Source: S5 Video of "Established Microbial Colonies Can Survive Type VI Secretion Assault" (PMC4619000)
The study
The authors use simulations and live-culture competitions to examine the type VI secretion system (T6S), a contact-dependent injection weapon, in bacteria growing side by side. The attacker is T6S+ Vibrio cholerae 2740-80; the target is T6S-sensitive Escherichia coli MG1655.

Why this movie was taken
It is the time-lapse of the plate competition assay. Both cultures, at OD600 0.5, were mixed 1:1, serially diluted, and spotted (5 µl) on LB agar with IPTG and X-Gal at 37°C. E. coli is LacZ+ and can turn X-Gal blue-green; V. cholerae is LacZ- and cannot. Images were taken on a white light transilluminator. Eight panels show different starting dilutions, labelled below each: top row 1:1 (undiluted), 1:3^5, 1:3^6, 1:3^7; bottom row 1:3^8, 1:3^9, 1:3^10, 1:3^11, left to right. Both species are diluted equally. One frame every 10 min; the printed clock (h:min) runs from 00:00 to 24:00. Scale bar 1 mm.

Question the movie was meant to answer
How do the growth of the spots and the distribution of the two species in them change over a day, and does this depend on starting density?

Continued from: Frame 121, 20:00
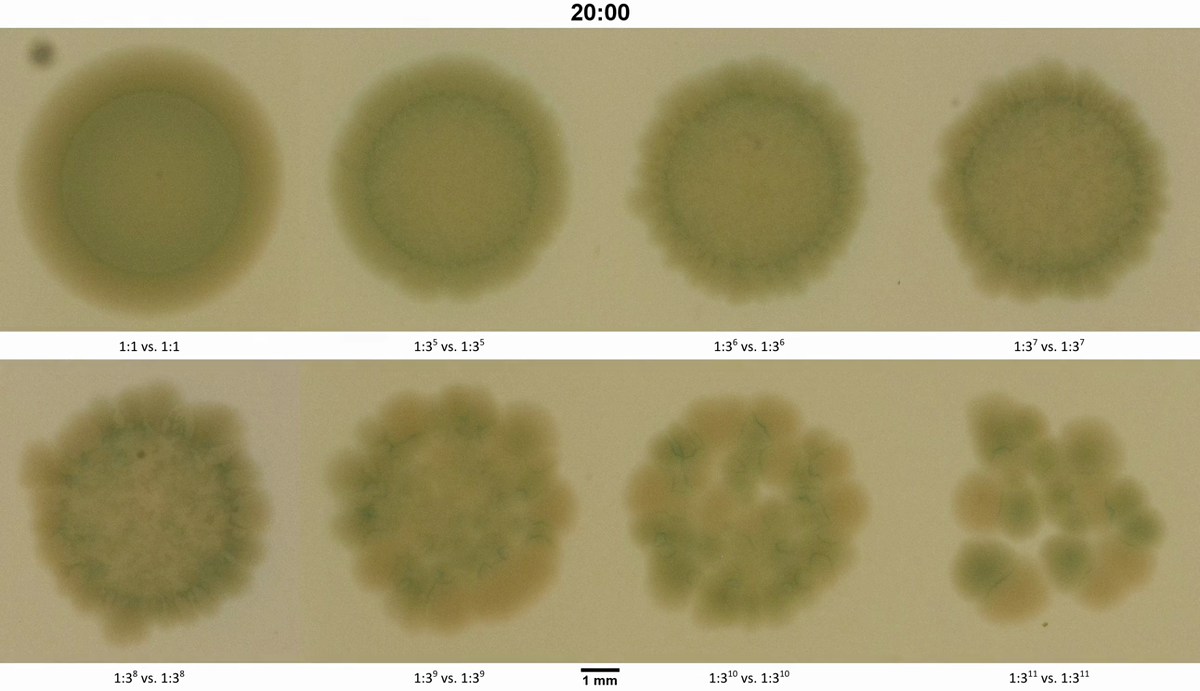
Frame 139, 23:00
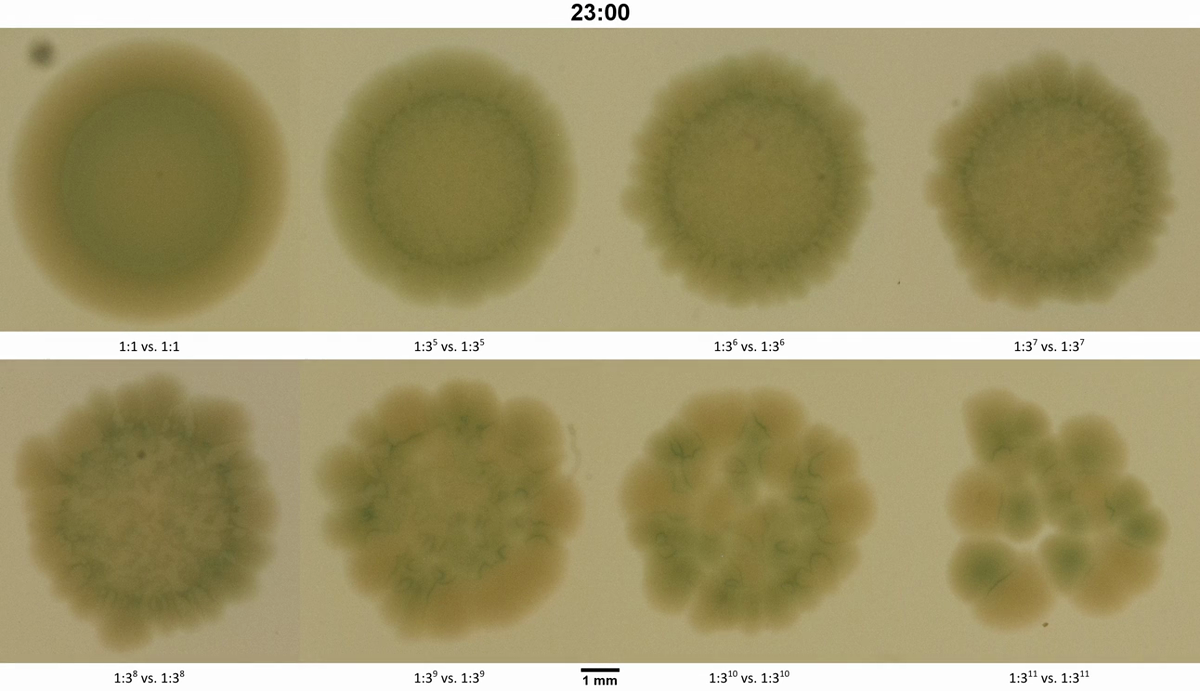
The free edges of the two species no longer keep the same pace. In the sparsest spot, tan, probably V. cholerae, colonies still advance about 0.14 mm into fresh agar over three hours, but dyed E. coli colonies only about 0.08 mm, continuing a slowdown that is stronger in E. coli. Unequal space and nutrients could contribute, since only a few colonies have free edges. The undiluted spot widens from about 6.9 to 7.25 mm, or about 0.16 mm at each edge, nearer the tan colonies' rate; that supports V. cholerae at its front better than colour does. The other diluted spots gain about 0.2–0.35 mm. A slow advance without acceleration suggests that only a narrow, well-fed rim is growing.

The territories behind these edges are essentially fixed. In the sparsest spot, the dye line between the isolated E. coli and tan colonies still does not move, so the killing front remains stalled. E. coli colonies there keep dyed cores inside paler margins, while tan colonies stay undyed to their centres. The density pattern therefore persists: sparse founders keep distinct E. coli territories, whereas dense mixtures retain only a dyed record that cannot count survivors.

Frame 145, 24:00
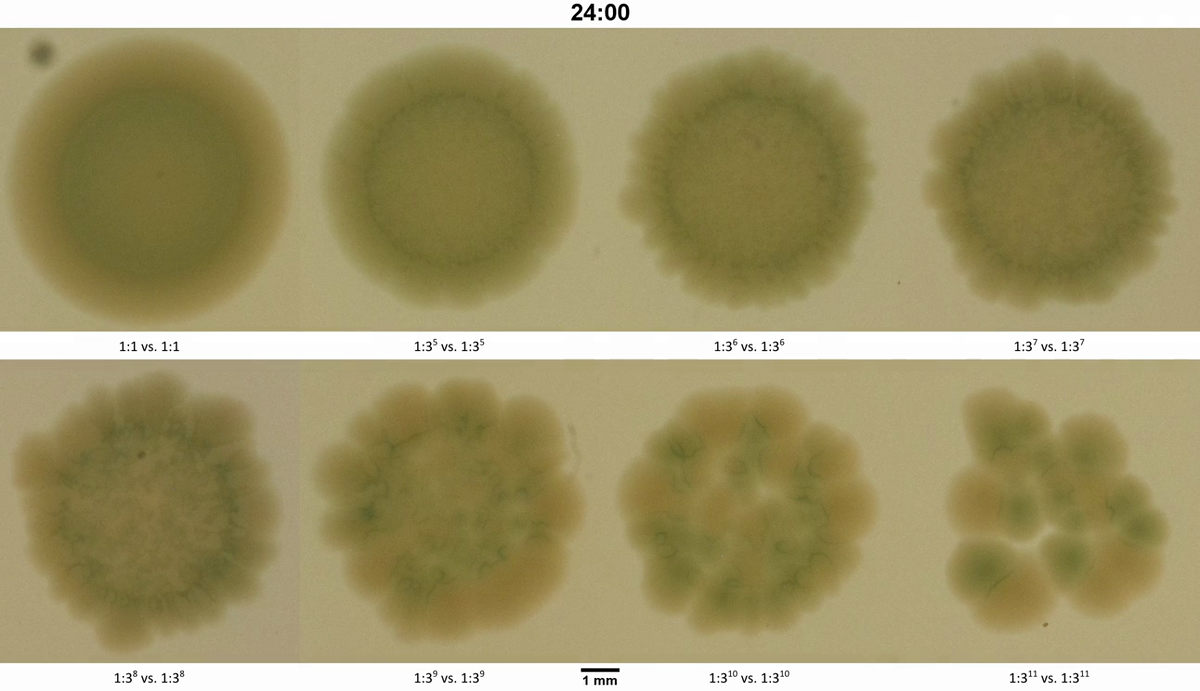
Both species end the day still creeping outward, with no new turnover behind the edge. The undiluted spot gains only about 0.1–0.15 mm in this last hour, to roughly 7.4 mm, close to its earlier rate, and the lobes of the diluted spots lengthen barely measurably. In the sparsest spot, the dye line between the isolated E. coli and tan colonies is still in place, so nothing suggests that V. cholerae has resumed its advance.

Starting density has therefore set the final layout more than the final size. Well-mixed dense founders leave no distinct E. coli territory, whereas sparse founders give E. coli time to build colonies that meet V. cholerae only at their borders. Limited contact with T6S probably explains that survival, and dye lines at mixed borders hint at where contact occurred. However, wide spacing alone also makes clonal patches, so separating killing from simple segregation would need a T6S-deficient attacker and counts of viable cells.

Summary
V. cholerae kills with T6S only on contact, so founder spacing decides how much of the E. coli population it can reach. Both species first had to grow. The undiluted spot appeared at about 01:10, 1:3^5 at about 04:40, and the sparsest spots near 07:20, a delay implying roughly 20–25-minute doublings.

In the undiluted spot, E. coli made X-Gal product by 03:10, but its centre lagged in dye from about 02:00 and was tan by 06:10, suggesting early loss of E. coli. By 08:00, about twenty founders at 1:3^11, roughly half of each species, formed mostly separate colonies. From about 08:20 to 09:00, sharp dye lines appeared in the diluted spots, and by 14:00 several marked contacts between dyed and tan colonies. Dyed E. coli colonies nevertheless stayed whole, probably because T6S reached only their outer cells.

After about 14:00, established borders were fixed and growth shifted to free edges. The undiluted spot widened steadily from about 5.8 mm at 11:00 to 7.4 mm at 24:00 while its dyed disc stayed put. Intermediate dilutions developed lobed margins. In the sparsest spot, E. coli's free edges slowed more than those of the tan colonies.

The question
The movie answers this partly. Starting density clearly sets when growth becomes visible (06:10) and how finely the species are mixed (11:00), but it has less effect on the later pace of expansion (11:00 to 24:00). Dense spots form a continuous layer with a tan or faintly dyed interior and a paler fringe. From 1:3^9 to 1:3^11, distinct dyed E. coli and tan, probably V. cholerae, territories persist to 24:00.

This fits contact-limited killing. However, insoluble dye cannot count living E. coli, and pale fringes do not identify a species, because E. coli's own young margins are pale and dye reaches into the agar ahead of the cells. No T6S-deficient attacker is shown, so killing cannot be separated from growth differences or clonal segregation.

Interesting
First, dye concentrates in thin lines at colony contacts (about 08:20 to 24:00). In the sparsest spot several lie on dyed–tan borders, and touching dyed or touching tan colonies lack them. Lysed E. coli may spill β-galactosidase there, with debris then blocking further attack. Confidence is moderate: the contacts are few, and one early arc began inside a dyed clump. Compare T6S-deficient attackers and E. coli-only contacts, with a dead-cell stain.

Second, tan colonies with free edges in the sparsest spot advance about 0.75–0.8 mm from 11:00 to 24:00, against 0.45–0.8 mm for dyed ones, and nearly twice as fast in the last hours (0.14 against 0.08 mm in three hours). V. cholerae may simply expand for longer, gaining ground without killing. Confidence is moderate, from few colonies with unequal space. Measure isolated single-species colonies, with and without T6S.

Third, the margin is smooth in the undiluted spot but increasingly lobed with dilution (20:00 to 24:00). Fewer founder lineages may share the front, each making a broader sector. Confidence is moderate for founder number and low for each lobe's identity. Use differently fluorescent strains and sample lobes for viable counts.

